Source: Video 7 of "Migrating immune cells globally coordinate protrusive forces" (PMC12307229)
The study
The authors use mature mouse dendritic cells, grown from immortalised blood progenitor cells, and film them moving through collagen gels, under agarose and in microfabricated channels, to ask how the actin cytoskeleton and the cell's surroundings act on each other.

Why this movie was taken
It looks at cells inside a fibrous 3D matrix. The cells express LifeAct-eGFP, which labels filamentous actin; the collagen I is labelled with Alexa Fluor 594. No inhibitor or mutation is mentioned. In this assay, gels are overlaid with the chemokine CCL19; the related figure gives 3.5 mg/ml collagen. After a title card, the first part shows actin in cyan and collagen in red, with a white square marking the close-up area. The second part shows that close-up in inverted grey (dark means more signal): collagen left, actin right. Spinning-disc confocal, one stack every 60 s for 20-25 min; the close-up clock reaches 24 min. Close-up scale bar 2 µm.

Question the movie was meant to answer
Do collagen fibres near the cell change position or shape over time, and is there any relation, in place or time, to the actin signal?

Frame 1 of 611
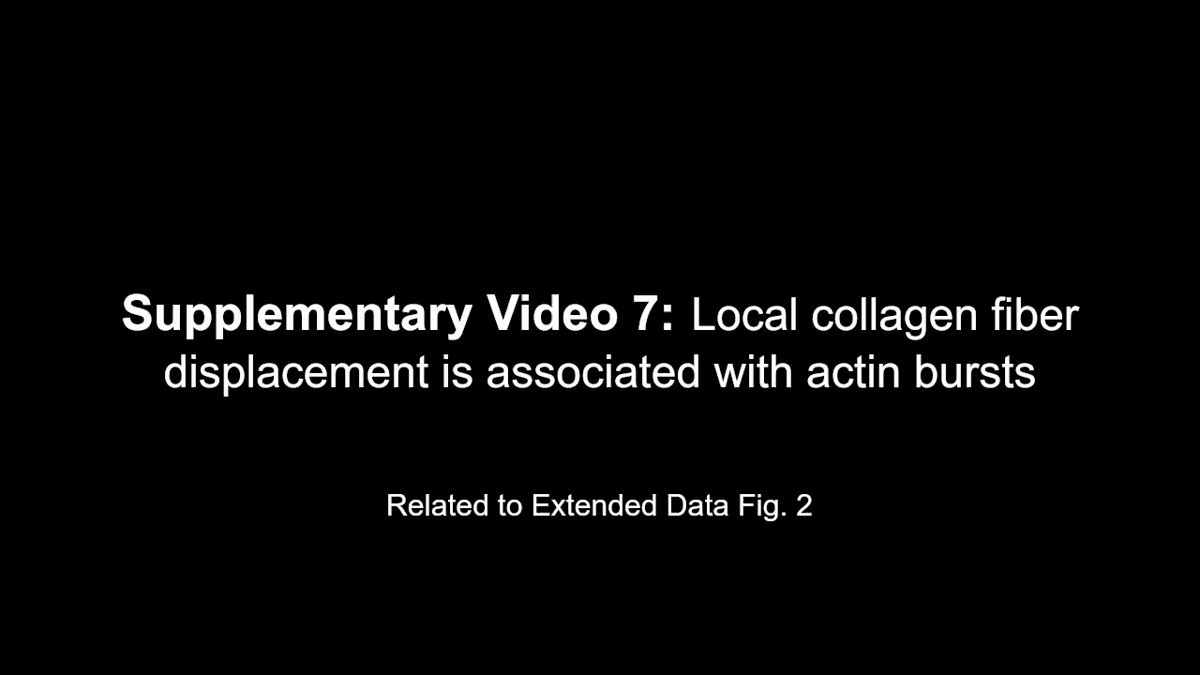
The system is a mature dendritic cell squeezing through a mesh of collagen I fibres, much as it would cross tissue on its way to a lymph node. Mature dendritic cells sense CCL19 through CCR7, and from other work they are known to move through such gels largely without integrin adhesion: Arp2/3-driven actin networks push out the front, while myosin II contracts the cortex and helps drive the bulky nucleus through narrow pores. They generally do not need to digest the matrix, so they must find a gap, deform themselves, or push fibres aside.

LifeAct-eGFP will report where filamentous actin accumulates, and labelled collagen will show whether nearby fibres bend or shift. If actin polymerising against the membrane pushes outward, a local burst should coincide with fibres moving away from the cell; myosin-based pulling on adhered fibres should draw them inward instead. With one stack per minute, the order of events within a minute cannot be resolved, and association alone will not prove that actin causes the displacement.

No cell or fibre is visible yet, so the system's starting state is unknown. The title card states the authors' conclusion, that local fibre displacement accompanies actin bursts, which the coming frames must support.

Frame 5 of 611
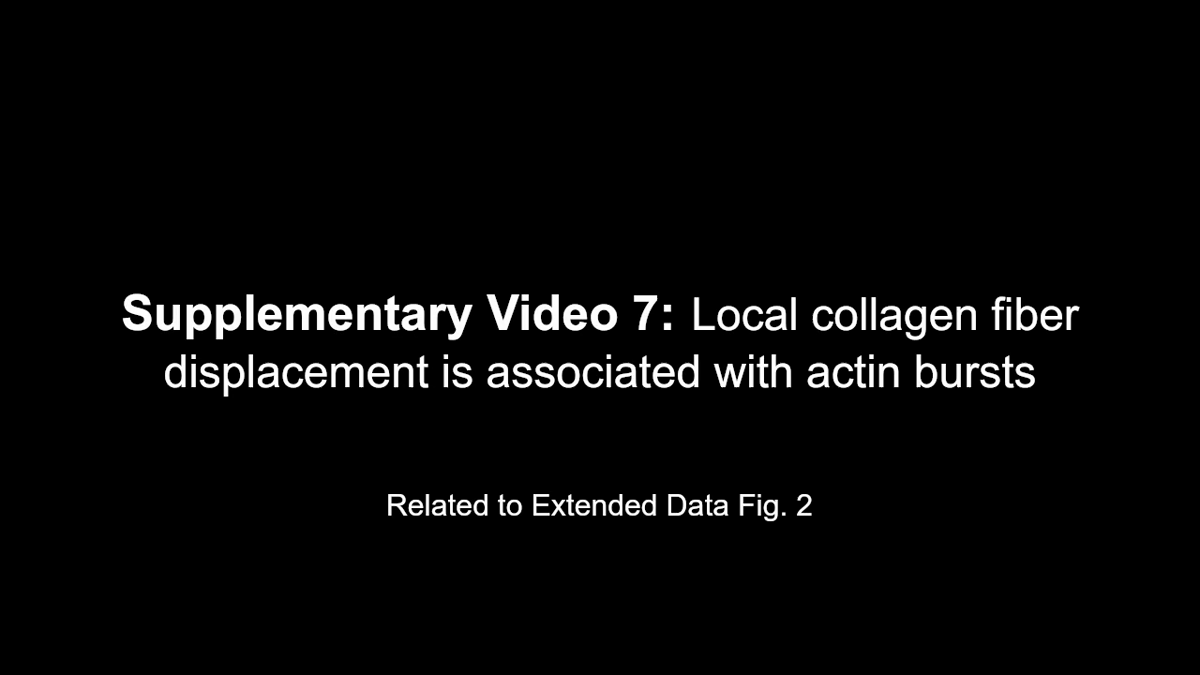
Neither the dendritic cell nor its collagen matrix has appeared yet: the title card is still showing, so no biological time has passed and nothing can be said about actin or fibre movement. The expectations set out earlier, outward displacement if actin pushes and inward displacement if the cell pulls on adhered fibres, remain untested.

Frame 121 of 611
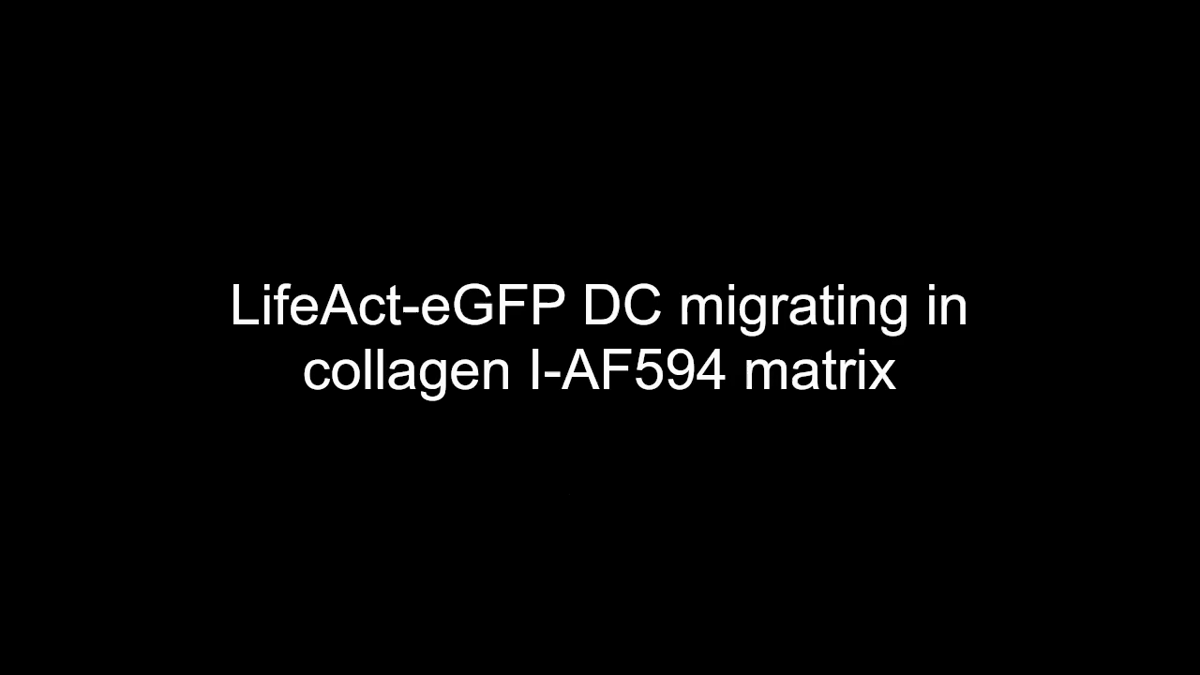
The dendritic cell and its matrix are still not in view; a second caption now introduces a LifeAct-eGFP dendritic cell migrating in AF594-labelled collagen I, so no biological time has passed and neither pushing nor pulling on fibres can yet be judged.

The caption does sharpen what the coming frames can tell us. LifeAct binds filamentous actin, so a brighter patch would mean more filaments in that place, whether newly polymerised or gathered there by cortical flow or contraction; it cannot separate Arp2/3-driven growth from myosin-driven compaction. The collagen label shows where fibres lie but not the force on them. Because the cell is described as migrating, fibres could also shift simply because the cell body or nucleus wedges through a pore. A link to actin bursts would be more convincing if fibres move only beside the burst and relax when it fades.

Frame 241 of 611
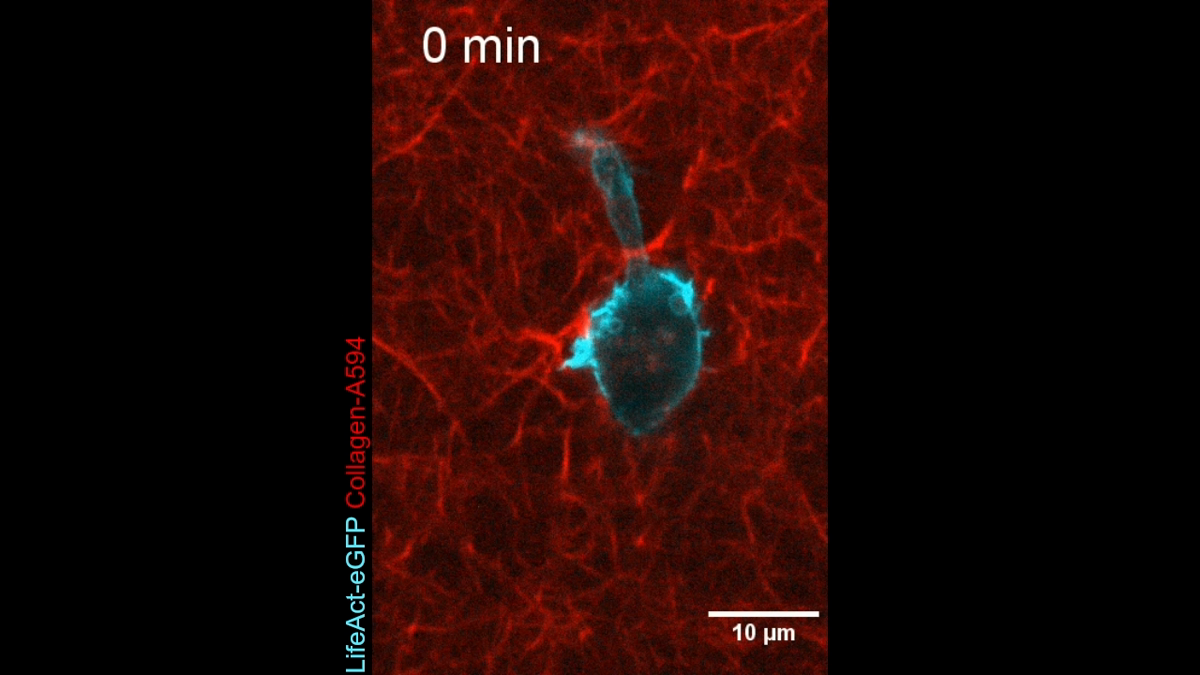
The dendritic cell is now visible, confined in the collagen mesh: a body about 10 µm wide, probably holding the nucleus, joins a process about 12 µm long through a neck of 2 µm or less where a collagen bundle crosses. That bundle probably limits the pore. One time point cannot show whether the process is a leading protrusion or a trailing tail.

Filamentous actin is concentrated locally rather than spread evenly around the cortex. LifeAct is strongest on the two shoulders flanking the neck and in a spiky patch on the flank, which abuts a thick collagen bundle where several fibres converge; the process and opposite end are weaker. This fits Arp2/3-driven actin building where the cell meets resistance, but contraction against attached fibres could look similar, and the bundle may have been there already. Small actin-rimmed rings near the shoulders are probably macropinosomes, common in dendritic cells. Fibre displacement cannot be judged yet.

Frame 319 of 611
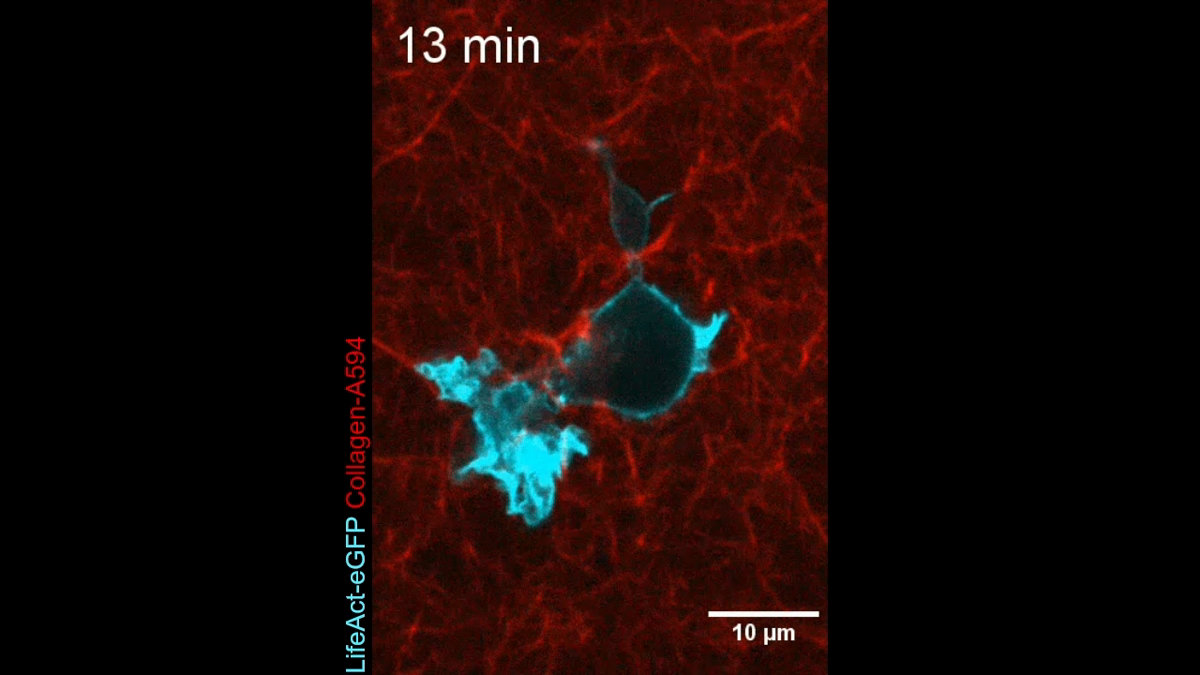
The dendritic cell has built a new front from the flank beside the thick collagen bundle, while its body, probably held back by the nucleus, stays in the pore. By 2 min two actin-rich lobes straddle the bundle; the upper one then largely collapses and the lower one wins, growing by 6-10 min into a ruffled, LifeAct-rich protrusion about 10 µm across. By 13 min its centre dims and actin concentrates in two diverging branches. This looks like path exploration by probably Arp2/3-driven networks, with competing protrusions sampling different gaps.

The older process is thinning and actin-poor, so it is more likely a trailing tail or abandoned protrusion than the front. A smaller actin patch on the opposite flank fades, then returns as spikes by 13 min.

The thick bundle moves by less than 0.2 µm, so the cell mostly grows around it. A thinner fibre enveloped by the front does yield: it bows by about 1 µm away from the body between 5 and 7 min, as dense actin fills the space around it, and has recovered about half of that by 13 min. Fibres far from the cell move only about 0.1 µm, so this bending is local. It fits pushing by the front, although pulling toward the growing lobe could look similar here.

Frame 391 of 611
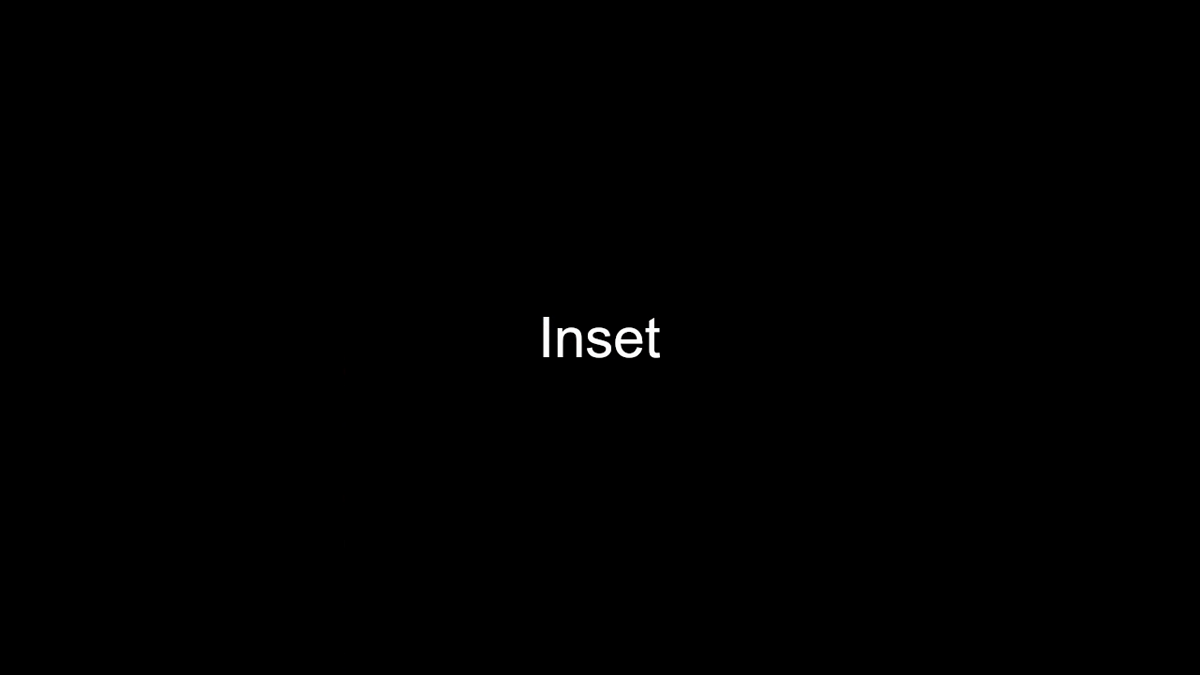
The dendritic cell keeps extending its front without moving its body, then seems to shift actin assembly to other sites. Between 13 and 19 min the side branch shrinks to thin spikes, while the dominant branch pushes about 4 µm further by 16 min, then stalls as a compact actin-rich head joined to the body by a dim, narrow stalk. By 21-23 min that head has shrunk and broken into patches, through disassembly or by leaving the imaged depth. Meanwhile, actin ruffles build beside the neck from 19 min and return on the opposite flank. Competition for shared actin or Arp2/3 activators could explain this, but the nucleus probably still cannot pass.

The older process neither retracts nor disappears, and its cortical actin rises around 19 min, so my tail or abandoned-protrusion reading is less secure.

The close-up region covers fibres crossing the link between body and front, where the actin is now sparse. The fibre that bowed during the earlier burst no longer bends outward; it only creeps back toward the body by about 0.2 µm. With the dense network gone, no new push on it is apparent.

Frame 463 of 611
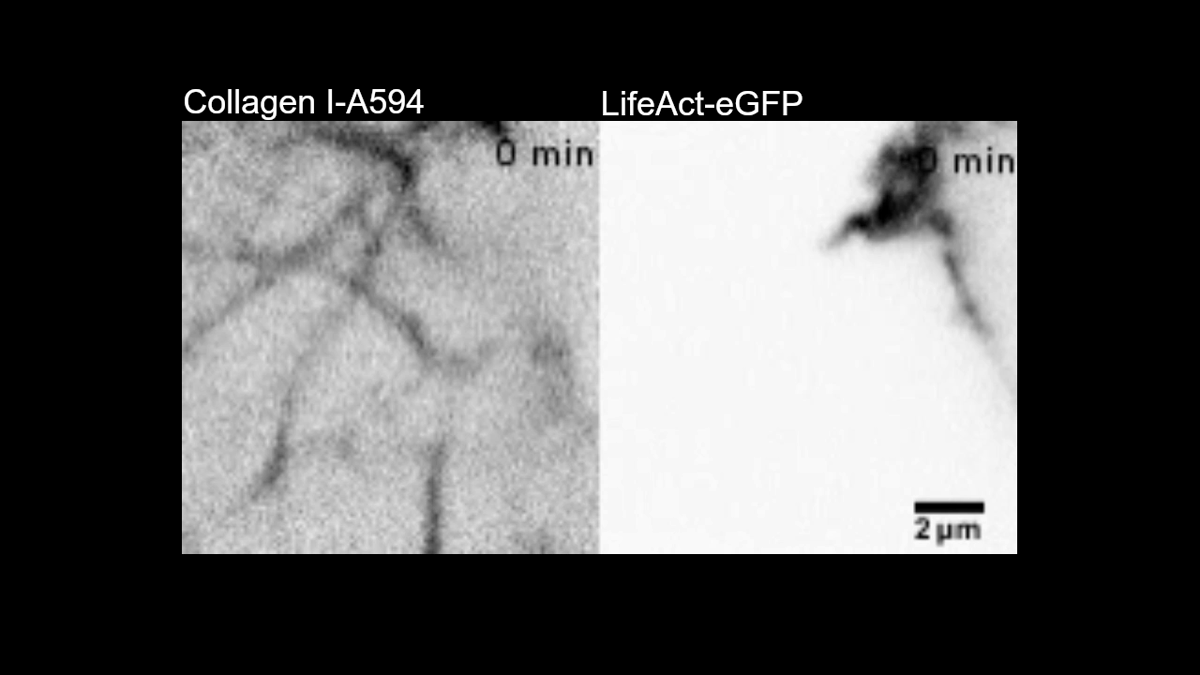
At the start of the interval, the dendritic cell has gathered filamentous actin at one corner of its edge, poised to grow into a stretch of matrix it does not yet occupy. The clock restarts at 0 min, so this is probably the flank patch seen earlier, before the new front had grown out.

LifeAct is concentrated in a patch with a tapering spike about 2 µm long. A thinner actin line running from the patch probably marks the cortex, because faint signal lies on its body side only. Matching positions between the two panels, the spike reaches a collagen strand descending from the thick bundle, so the actin may be probing or loading that fibre, though contact in depth is not certain.

Collagen beyond the cell forms a branched, curved network. Those bends exist without actin beside them, so curvature alone does not show pushing. These positions are the baseline: fibres near the patch should move more than distant ones if actin displaces them.

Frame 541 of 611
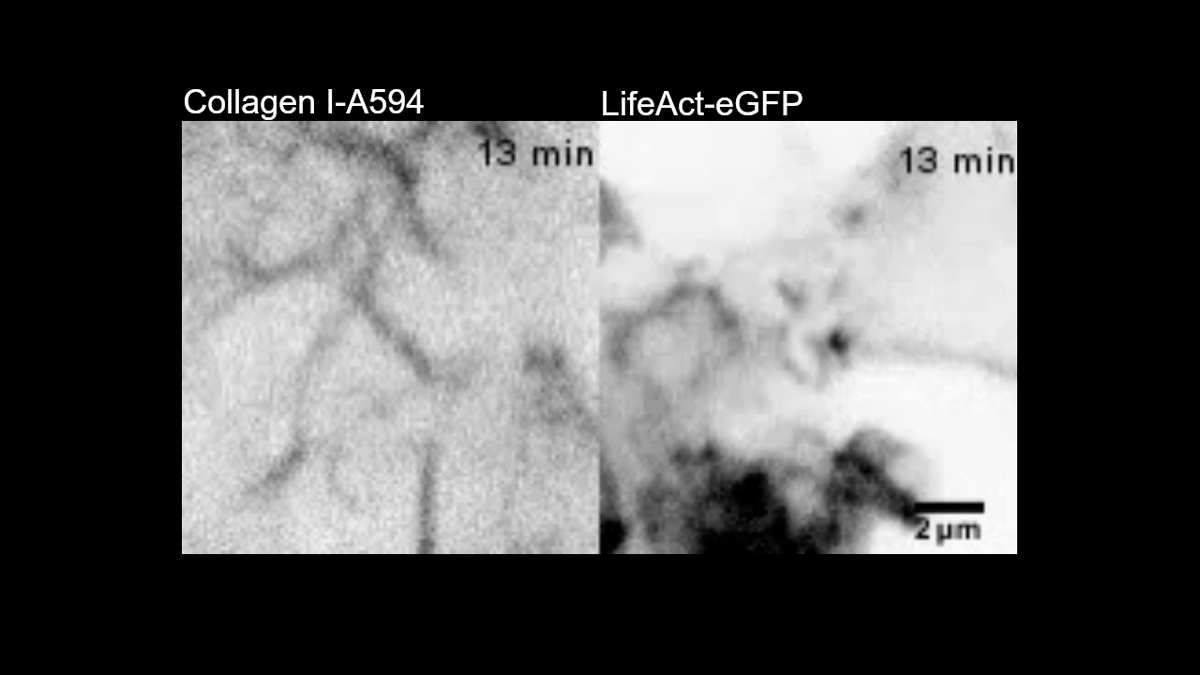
The dendritic cell pushes a protrusion through this network, and fibres yield where dense actin builds against them. The corner patch spreads into ruffled lobes by 4 min and fills much of the gap by 8 min. By 11-13 min LifeAct weakens in the connecting region and concentrates in the advancing front, probably as branched networks disassemble behind and assemble ahead.

The strongest match comes at 5-8 min. The central strand had shifted slightly at 2 min, with a dense actin patch inside its bend. It now bows to about 1 µm from its starting place at 7 min, as a curved actin band forms 0.2-0.3 µm inside the curve, on the body side. That band is mostly gone by 12 min, and the strand straightens and recovers about half the shift by 13 min. This fits outward pushing on an elastic fibre, though actin may instead assemble where a fibre indents the membrane, and actin beyond the strand could pull.

Other fibres respond too. The left-hand fibre shifts about 0.3 µm at 4-5 min beside an actin ring, and about 0.5 µm by 9 min, without recovering. The vertical lower fibre moves 0.4 µm by 10 min, most of it as ruffles pass to its body side, then partly returns. Its oblique neighbour shifts about 0.4 µm toward it and stays.

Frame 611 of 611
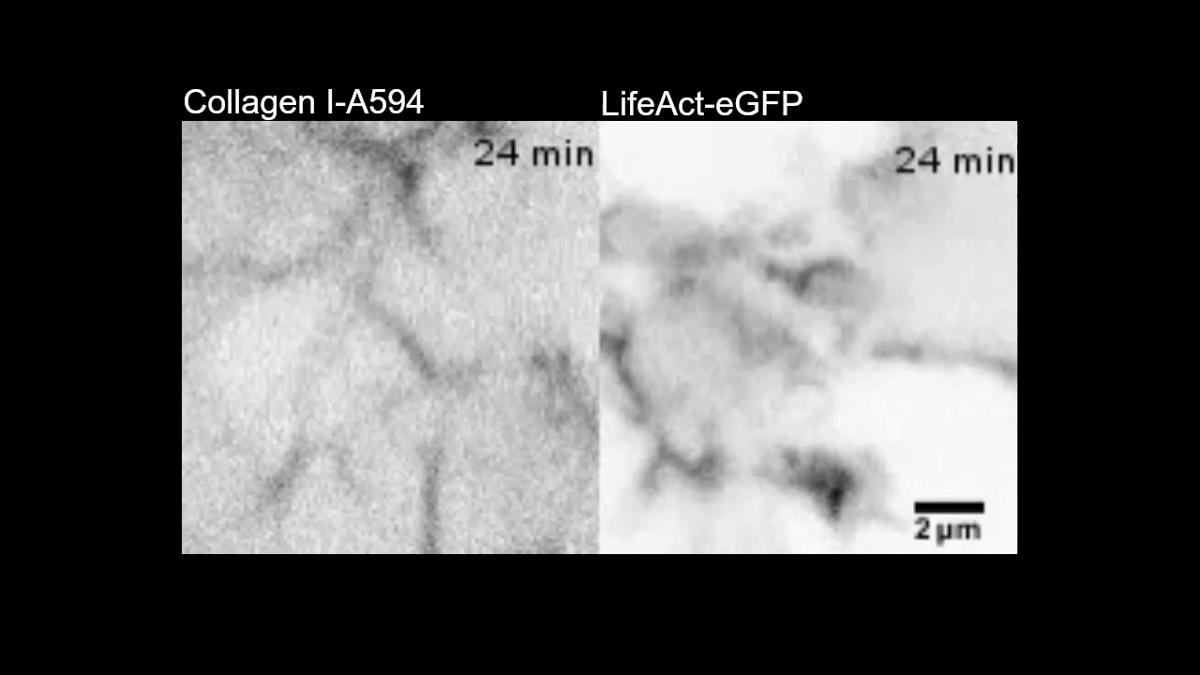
The dendritic cell dismantles most of the front's dense actin network, and the surrounding fibres stop moving much. Between 13 and 15 min the dense LifeAct mass breaks up, and by 19 min two foci remain on its lower edge, about 0.6 µm from the vertical lower fibre and nearly 1 µm from the oblique one. The first stays strong and spiky to 24 min; the second weakens, while an actin line along the side edge runs straight into it, as expected if the cortex is under tension between anchors. Contact-triggered actin assembly or snagging on fibres could look alike.

The foci do not visibly pull the two fibres together: their gap stays near 4 µm from 13 to 24 min, and the vertical fibre eases back by about 0.1 µm. Actin spots reappear along the left-hand fibre at 17-19 min, yet its main stretch stays within about 0.1 µm. The central strand relaxes a little further, leaving roughly a third of its earlier 1 µm shift.

The spot near the central strand fades by 15 min, and a new ruffle there at 24 min brings no outward bend. Small or brief actin structures therefore leave fibres nearly in place where the dense front had moved them. The link is real in places, but neither universal nor proven causal.

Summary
Mature dendritic cells usually cross collagen by sending actin-rich protrusions into gaps, then drawing the nucleus through by actomyosin contraction, without needing proteases in porous gels (PMC5936769). This cell showed mainly the first step. At 0 min its body, joined by a narrow neck to an older process, concentrated LifeAct at the neck and beside a thick collagen bundle. By 2 min two lobes straddled the bundle. One collapsed, and the other became a broad front by 6-10 min, split into branches by 13 min, extended about 4 µm further by 16 min and shrank by 21-23 min. The rounded body stayed behind, probably because the nucleus could not pass, while actin returned near the neck and on the opposite flank.

In the close-up, the patch spread into ruffles by 4 min, filled much of the gap by 8 min, and left two foci near fibres from 19 to 24 min. This repeated building and dismantling fits Arp2/3-driven exploration, though neither Arp2/3 nor myosin was tested.

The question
Yes for movement and for a link in place and time; cause remains open. Fibres near the cell move by 0.4-1 µm, while distant fibres typically move about 0.1 µm. The best match is at 5-8 min in the close-up: the central strand bows about 1 µm away from the body as a curved actin band forms just inside its bend, then recovers about half by 13 min, once that actin has mostly gone. The left-hand fibre shifts at 4-5 min beside an actin ring, and the vertical lower fibre shifts mainly at 8-10 min as ruffles pass it (frames 463-611).

The link is not uniform. The two lower fibres end about 0.6 µm closer, mostly by 9-11 min, which could involve pushing or pulling. Actin spots on the left-hand fibre at 17-19 min and a ruffle near the central strand at 24 min bring no clear outward shift. One-minute sampling and no actin perturbation leave open whether actin moves fibres or assembles where they indent the membrane.

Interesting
1. The front extends and shrinks while the body stays put. Protrusion may be uncoupled from nuclear passage, so the cell could be testing a path before committing. The stall is clear; the nuclear cause is a guess. Labelling the nucleus and varying pore size or lamin A/C would test it.

2. Dense actin moves fibres, but the foci that outlast it do not visibly pull them closer. Force may depend on how much actin builds up under load. In zebrafish neutrophils confined between epithelial cells, a Cdc42- and WASP-dependent actin network is reported to push neighbours outward (PMC12889812); whether that applies here is unknown. Confidence is moderate for the contrast, low for the mechanism. Faster imaging, Cdc42 or Arp2/3 inhibition, and talin or vinculin imaging would separate pushing from anchoring.

3. Recovery differs between fibres. The central strand springs back by about two thirds by 24 min and the vertical fibre mostly returns, but the left-hand and oblique fibres keep shifts of about 0.4-0.5 µm. The cell may leave a lasting path through some fibres, or may still be holding them. Confidence is moderate for the shifts, low for the cause. Imaging after the cell leaves, or after actin depolymerisation, would distinguish these; full 3D stacks would exclude movement out of focus.

